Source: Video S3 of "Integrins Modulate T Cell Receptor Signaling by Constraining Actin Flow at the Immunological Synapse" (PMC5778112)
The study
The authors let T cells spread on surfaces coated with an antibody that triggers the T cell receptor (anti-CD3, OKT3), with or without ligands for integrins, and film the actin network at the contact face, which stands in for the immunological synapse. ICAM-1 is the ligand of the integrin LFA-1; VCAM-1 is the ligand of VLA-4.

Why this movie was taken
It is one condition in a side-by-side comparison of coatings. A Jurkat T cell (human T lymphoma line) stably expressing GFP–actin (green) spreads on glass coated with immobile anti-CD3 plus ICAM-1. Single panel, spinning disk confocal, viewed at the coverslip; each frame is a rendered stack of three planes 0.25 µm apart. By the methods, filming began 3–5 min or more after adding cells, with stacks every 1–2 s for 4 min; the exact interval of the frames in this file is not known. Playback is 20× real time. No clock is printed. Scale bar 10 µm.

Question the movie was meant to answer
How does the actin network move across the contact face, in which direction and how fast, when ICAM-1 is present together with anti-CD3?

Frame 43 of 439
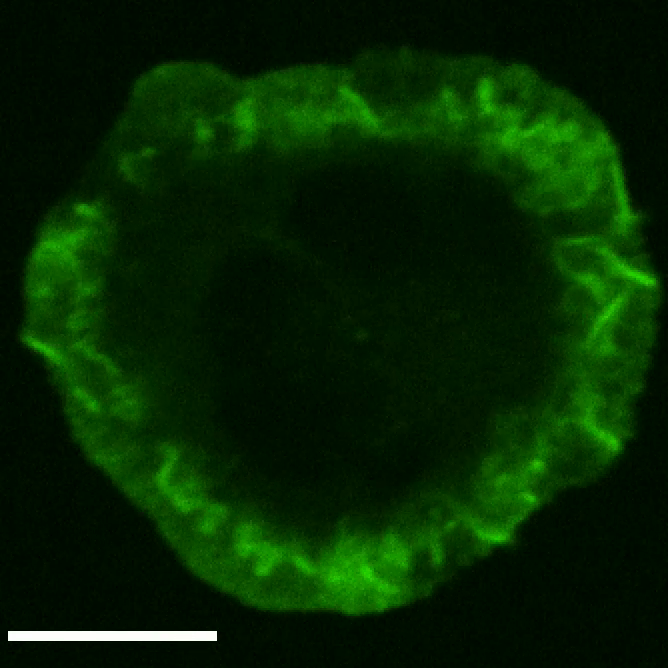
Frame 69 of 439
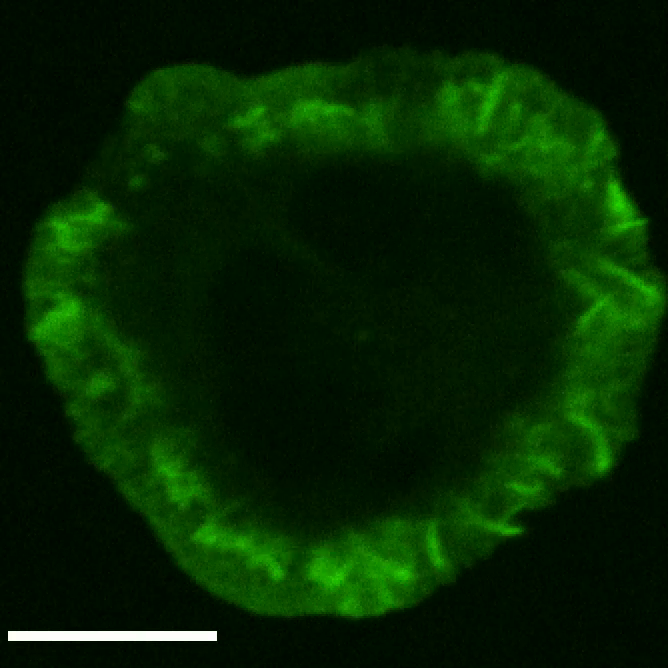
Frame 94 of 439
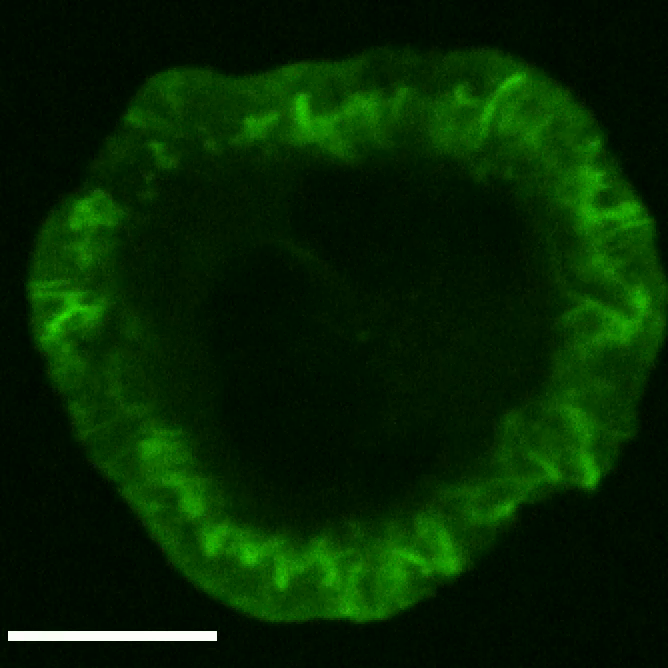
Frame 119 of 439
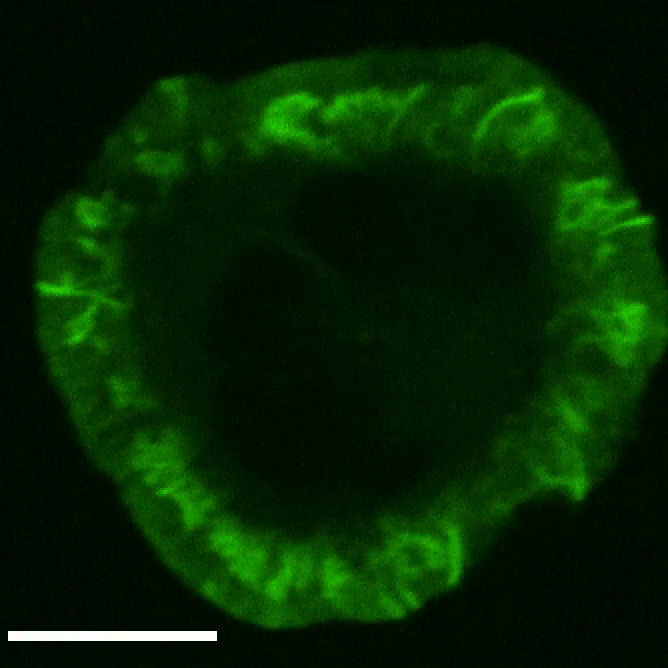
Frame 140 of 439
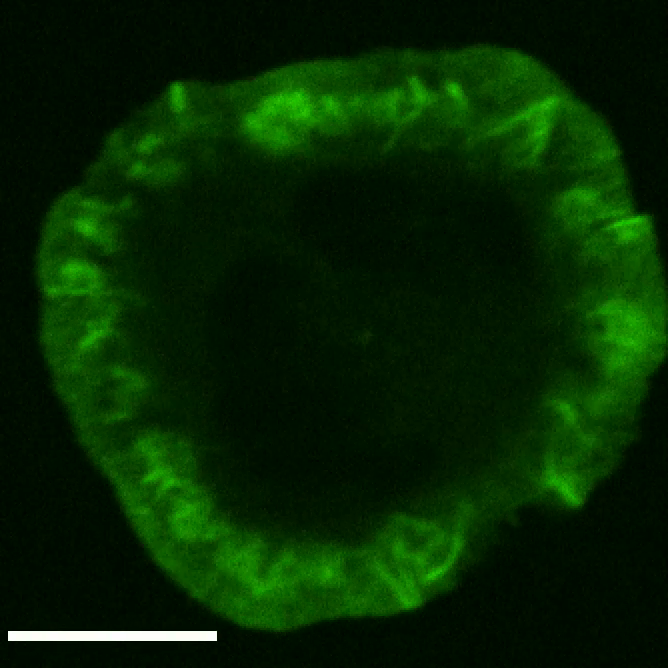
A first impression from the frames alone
Edge footholds hold, load with actin and then slip inside a steadily flowing network. Seen: bundles or cable ends keep their outer tip at the margin for tens of frames while neighbouring actin moves inward, thicken into dense wedges, and are then carried inward as the edge holds. The sequence repeats at separate sites. Inference: this resembles load-and-fail behaviour of a molecular clutch, with LFA-1 on immobile ICAM-1 the obvious candidate. Bulk slowing by integrins would not by itself produce discrete slip events. Steady tip growth or membrane folds could mimic it.

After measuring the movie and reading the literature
Clinging edge actin bundles do not need ICAM-1
In one spreading T cell, two of three tracked actin bundles sat at the cell edge, thickened and were then swept inward while the third faded in place; similar edge bundles were denser in both cells filmed without ICAM-1, so they are not evidence that the integrin LFA-1 grips and slips.

When a T cell spreads on activating glass, actin assembles at its rim and streams inward. The first reader saw bundles whose tips stay at the rim, thicken into wedges and then slip, and suspected a clutch in which LFA-1 grips ICAM-1 until it fails.

What could not be tested comes first: no adhesion marker, no LFA-1 block, no view of actin inside a held bundle, one cell per condition, and an unknown frame interval.

The structures are real; frames are distinct and barely bleached. Of three named sites, two follow the description. At the upper right the tip stayed about 0.5 um from the edge in frames 48-68 while excess brightness rose almost fivefold; it then detached and moved in at about 0.05 um per frame. At the upper left the same happened, with release near frame 354, but the edge itself had retracted 0.6 um during the hold, so the tip held to the edge rather than the glass. At the third site the wedge grew and faded in place.

The LFA-1 reading is not supported. Both cells without any integrin ligand carry denser edge ridges (2.36 and 1.66 per 10 um in S1 and S8, against 0.94 here), and S1 shows wedges by eye, although single release events were measured only in S3. In the source paper ICAM-1 does not slow Jurkat actin, and these cells carry about 15-fold less surface LFA-1 than primary cells.

A known behaviour is the best fit. In fibroblasts, bundles embedded in flowing actin drift sideways according to tilt, meet, zip together, pause and move on (PMC7296148). Here drift and tilt correlate as expected in S3 and S1, but not in S8 or S2. Averaged over ridge life, flow on ridges is not slower than beside them. Assembly at the tips is inferred.

Some measurements go the other way. On-ridge apparent flow is low before peak brightness and rises about threefold after it in S3 and S1, and rises in S8 too, with little change beside. The inner end of the first wedge stayed still for about 20 frames while it brightened. Constant flow with a pulsing source gave a smaller rise in simulation, and the method barely detected a simulated slip, so this is undecided. A grip other than LFA-1, such as TCR on immobile antibody, remains possible; so do membrane folds, because three planes are rendered together.

Overall: probably known bundle behaviour in a new setting; ICAM-1 is not required for the bundles in the two cells counted.

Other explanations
1) LFA-1/ICAM-1 clutch that loads and fails. For: 2 of 3 events hold and release; apparent local flow rises after the peak. Against: ridges and the same rise in 2 of 2 cells without ICAM-1; the paper finds no slowing of Jurkat flow by ICAM-1 and about 15-fold lower LFA-1 surface density than in primary cells. LFA-1 block not testable here. Probability 0.04.

2) Load and release through another grip, such as immobile anti-CD3/TCR or edge attachment. For: rise in S3, S1 and S8, larger than in the constant-flow simulation; first-to-last-third increase on ridges relative to beside in all three (p=0.007, 0.0007, 0.0025); inner end stationary during loading. Against: readout biased by brightening and fading; the upper-left tip moved with the edge; no slowing averaged over ridge life. Probability 0.22.

3) Membrane folds or ruffles made bright by rendering three planes. For: straight bright edge lines at frames 35-55 and 326-351 look like folded margins (movie sheets). Against: nothing decisive; single planes are not available. Probability 0.12.

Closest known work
PMC7296148 (opened) is nearest: actin bundles in fibroblasts on fibronectin move sideways at retrograde flow x tan(tilt), touch tip to tip, zip together, stay still for 30 s in one example, buckle and move on; actin folds are also described. Same: drift, convergence, pause and release of bundles embedded in flow. New here: only the setting, a Jurkat contact face with and without ICAM-1, and the unresolved rise in apparent flow after peak brightness.
PMC5778112 (source, opened): same cells; average flow only.
PMC6898998 (passages opened): Jurkat actin flow driven mainly by actin nucleation or polymerisation; no foothold cycle in those passages.
PMC8553091 (search result only): lamellipodium model with a clutch that generates arcs and microspikes.
PMC2535565 (search result only): nascent adhesions switch flow from fast to slow.

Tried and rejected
Template matching of edge-unwrapped frames passed synthetic tests but was too coarse at real speeds. Optical flow passed rigid-shift tests but read about 0.04 for a simulated 0.2 um/frame and could not cleanly separate simulated slip from constant flow, so the rise at peak brightness is not taken as proof of slip and on/beside equality is weak evidence. Radial kymographs following ridges were broken by tracking jumps. In S1 a neighbouring cell merged with the outline, so 185-305 degrees were excluded; in S2 the scale-bar sector was excluded. S1 has focus and brightness jumps.

